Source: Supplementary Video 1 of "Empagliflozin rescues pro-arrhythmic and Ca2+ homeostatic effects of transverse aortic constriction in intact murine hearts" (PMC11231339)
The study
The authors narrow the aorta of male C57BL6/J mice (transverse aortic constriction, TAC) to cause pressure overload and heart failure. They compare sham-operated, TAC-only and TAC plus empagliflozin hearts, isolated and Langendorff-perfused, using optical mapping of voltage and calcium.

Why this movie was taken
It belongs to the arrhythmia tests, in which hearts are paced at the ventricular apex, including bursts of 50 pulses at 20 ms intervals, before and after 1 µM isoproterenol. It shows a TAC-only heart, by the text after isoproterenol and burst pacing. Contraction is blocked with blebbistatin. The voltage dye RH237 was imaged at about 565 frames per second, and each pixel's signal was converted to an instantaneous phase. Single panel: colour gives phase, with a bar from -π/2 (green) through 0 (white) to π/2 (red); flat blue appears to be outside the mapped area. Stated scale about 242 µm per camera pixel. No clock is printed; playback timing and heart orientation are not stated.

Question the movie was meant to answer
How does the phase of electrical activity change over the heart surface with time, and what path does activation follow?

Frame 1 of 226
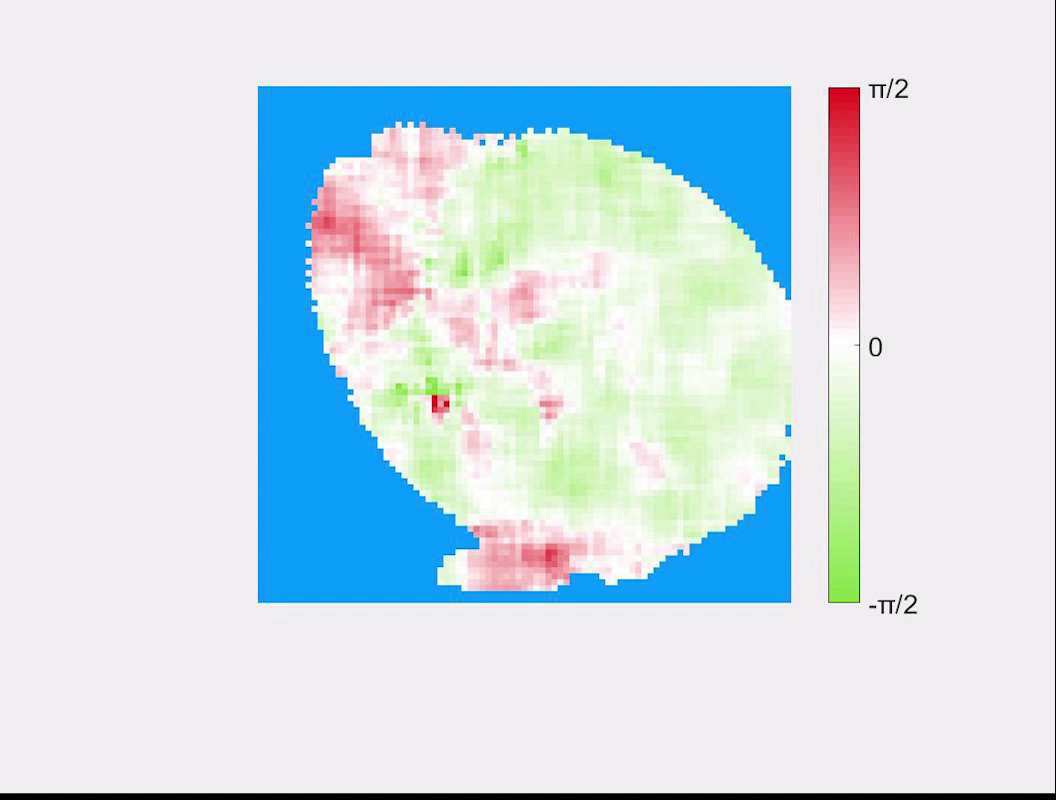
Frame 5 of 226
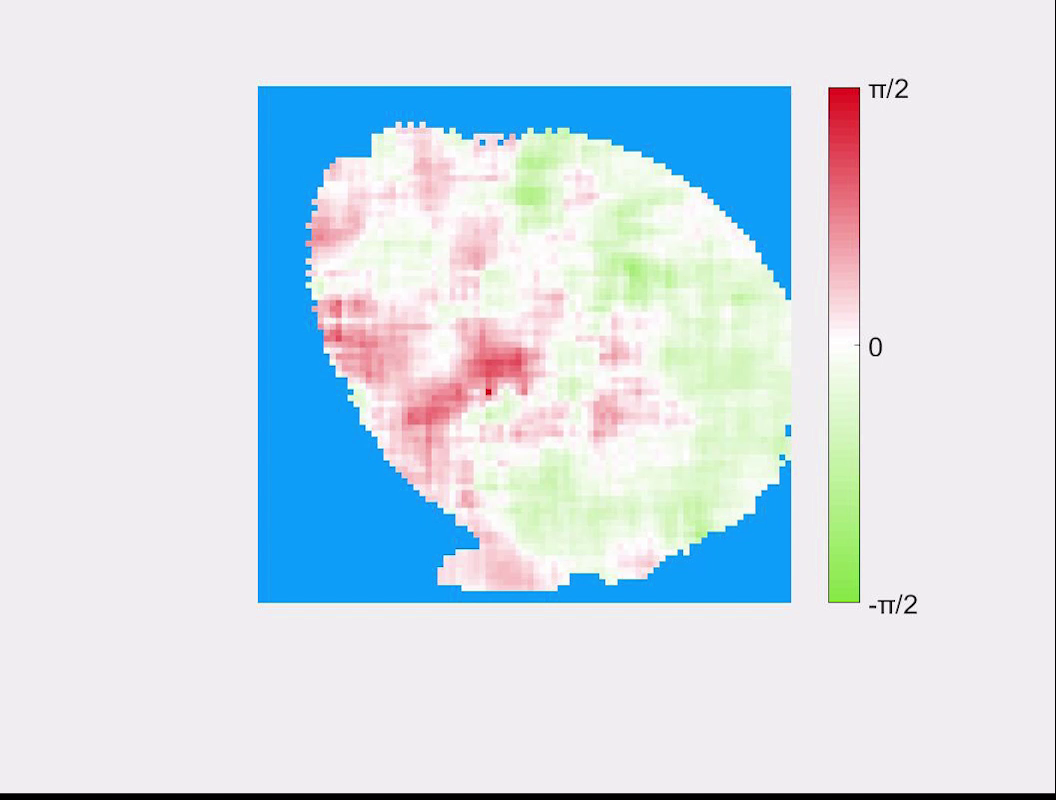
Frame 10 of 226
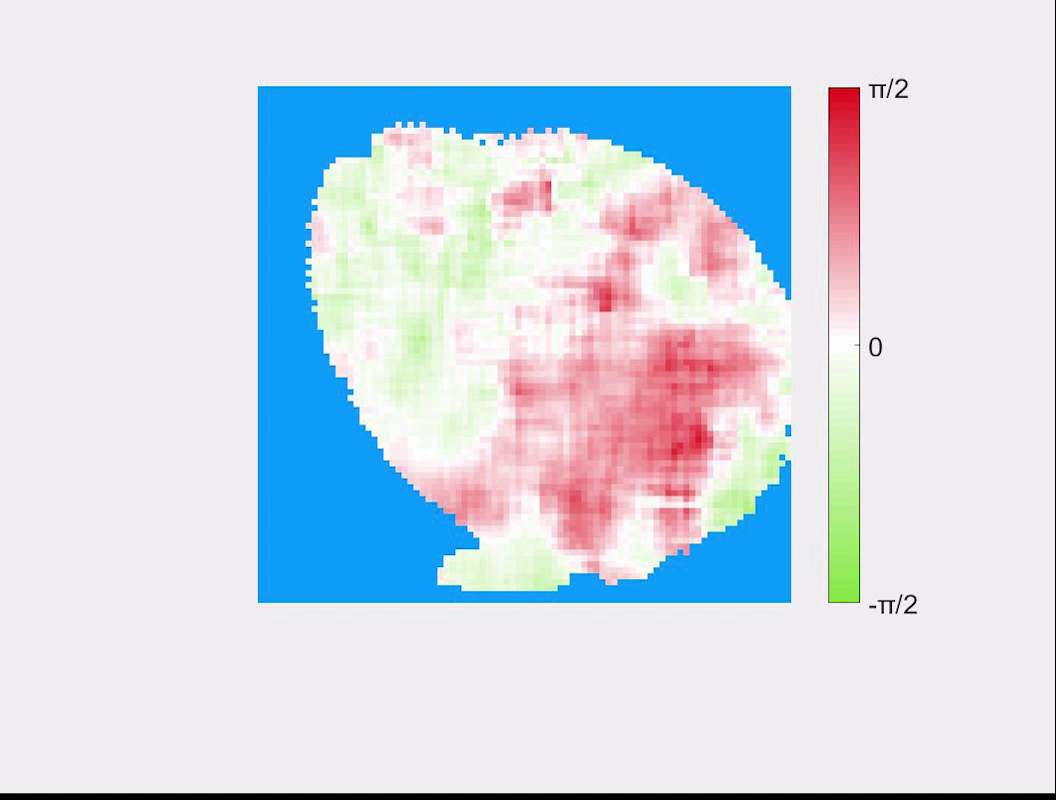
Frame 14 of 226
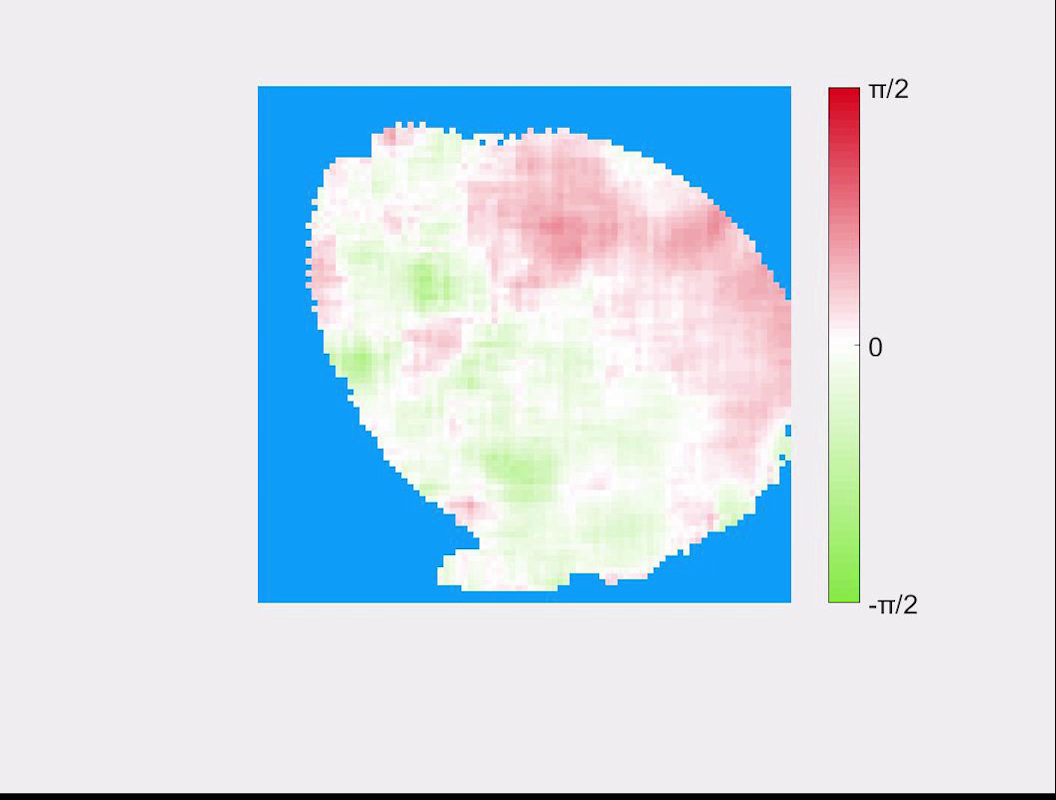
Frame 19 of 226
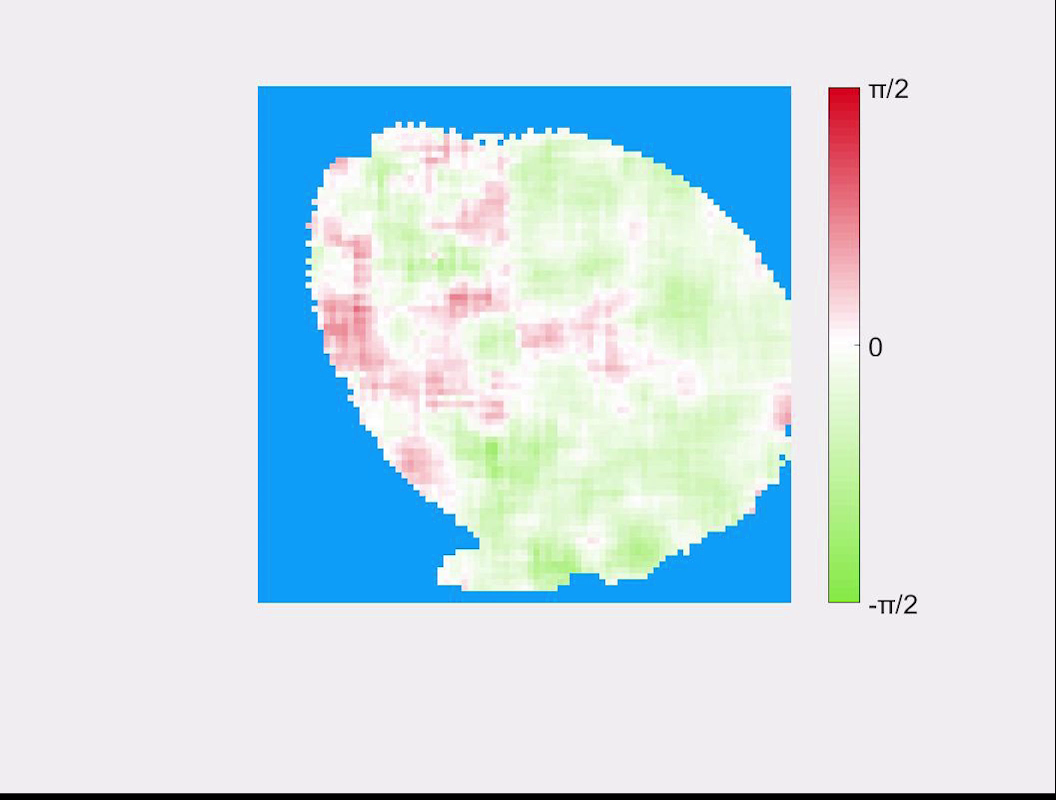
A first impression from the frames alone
Displayed phase decays in place instead of cycling through a full turn, which could hide rotors and weaken the 'quiet interval' argument. Seen: tissue goes from strong positive through zero to pale negative and waits there. Much of the surface lies near zero for most of the cycle, and extremes are rare. Negative patches are often deepest just before the wave arrives (far wall at 7 and 219) rather than just after (14, 33). Established: a full phase variable advances through 2π each cycle, and a rotor core is a point around which all phases meet. Inference: the signal trajectory may not encircle its reference point (offset, single-branch arctangent or filtering). Then a real rotor would leave no pivot in this map, paired specks would mark where the signal nearly crosses the reference, and near-zero phase would not mean electrical silence. The missing pivot and the lull are thus weaker evidence against surface re-entry than they look.

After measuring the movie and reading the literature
Heart phase movie could not show a rotor
The colour in this one mouse-heart movie swings back and forth near zero instead of going full circle each beat, so as drawn it could not show a rotor's pivot; a baseline left in the voltage signal is the likely but untested cause, and timing recomputed from the same pixels still shows a short pause in most of the visible tissue.

What cannot be tested comes first: there is no raw voltage and no second movie, so the cause is inferred from one recording of one heart.

When excitation circulates in heart muscle, each spot should run through a whole cycle of phase every beat, and the centre of rotation is where all phases meet. The first reader saw that this movie does not behave so. That is right. Decoded with its own colour bar, each spot rests on a pale negative plateau, rises through zero to a positive peak and falls back. The colour limits are almost never reached (0.07% of samples), so this is not a clipped or halved full phase. One-frame jumps that could hide a passage through the far side of the circle occur in only 4.3% of about 61,700 pixel-cycles. My earlier count of zero turns is withdrawn as proof, because values kept within +/-pi/2 cannot show a turn.

The likely cause is that a voltage baseline was left in. The deepest troughs flip to strong positive within two frames in 80% of 292 cases, never the reverse. Simulated offset angles can do this; amplitude and derivative displays did not. But the match holds only for some chosen offsets and noise levels, and the recovery of one turn per beat after filtering is no support, since noise gives the same. Reviews already state that the mean must be removed so that the loop encircles the origin.

The consequence stands on simulation. The displayed values hold no singularity in 226 of 226 frames. A simulated rotor drawn this way also loses its pivot, and recomputing brings it back. The missing pivot is therefore no evidence against re-entry.

The reader's second worry is weaker. Recomputed timing still shows a pause in well-locked tissue in 11 of 11 cycles, lasting 4-10 of about 17.7 frames at a 1% limit, though one cycle has none at 0.1%. Recomputed singularities, some long-lived, crowd into low-signal tissue, mainly at the upper left, and are rare where locking is high. Loops round that patch give one turn early and none later, within what surrogates produce.

The paper gives phase in [-pi, pi], uses that range in Fig 10e, and calls the movie's pattern centred macro re-entry. Figs 5, 7 and 9 do not bear on the display. A hidden pivot or a return path out of view remains open. This is a caution about one supplementary file and not new biology.

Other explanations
1. Full +/-pi phase clipped, halved, one-branch arctangent, or averaged after wrapping: predicts 10-54% of samples near or beyond the limits (seen 0.07%) and only 13-25% near zero (seen 72%). Under 5%.
2. Voltage or another amplitude labelled phase: the mean waveform fits; paired flips do not (0-7% against 35%). About 12%. It would hide a pivot too.
3. Other software-specific normalised angle: not separable without raw data. About 8%.
4. Real rotor hidden by the display: recomputed phase gives about 7 singularities per frame, 55 of 130 tracks lasting 9 or more frames and 11 lasting 36 or more. Density is 8.5 per 1,000 px per frame where locking is below the noise 99th percentile, 0.18 where locking exceeds 0.9; noise alone gives 31. Six of six loops round the upper-left patch have charge +1 in frames 8-124 and none of six in 124-218. In surrogates, all six are +1 in 6.7% of halves and all 0 in 10.8%. Not established, not excluded.
5. Return path out of view or through the wall: fits the pause; untested.

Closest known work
Nearest: PMC6215772 (opened), a review stating that phase loops must progress round a central point and that signals are made zero-mean so loops encircle the origin. Same principle. Left as new: only that this published movie appears to break it, with numbers.
PMC5362653 (opened): optimal Hilbert phase needs zero mean; atrial electrograms.
PMC8494009 (opened): phase as the angle about a point within the V-R cycle; phase defects. No reference outside the loop in the passages read.
PMC13705599 (opened): false positive and negative rotor detection from phase defects; different cause.
PMC11649530 (opened): murine CPVT hearts, OMapScope5 and phase maps; no offset discussion in the passages read.
PMC7386053 (listing only): singularity-detection algorithms.

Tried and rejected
2pi winding of displayed values: dropped as evidence, true by construction. One turn per beat after band-pass: dropped, noise does the same. Clipping, halving, one-branch arctangent, averaging. Amplitude, arctan(amplitude), dV/dt, Hilbert part alone. Displayed values as pi-periodic: still 0 singularities. Mean negative deepest just before the wave: rejected as a mean effect, kept for the extreme tail. Voltage rebuilt from the angle: consistency is built in, not used as proof. Pivot in the upper-left patch: not beyond surrogates. A check stopped on a script error, redone as; a check's cut-off lull output was redone as a check. Fig 10b could only be read by eye.

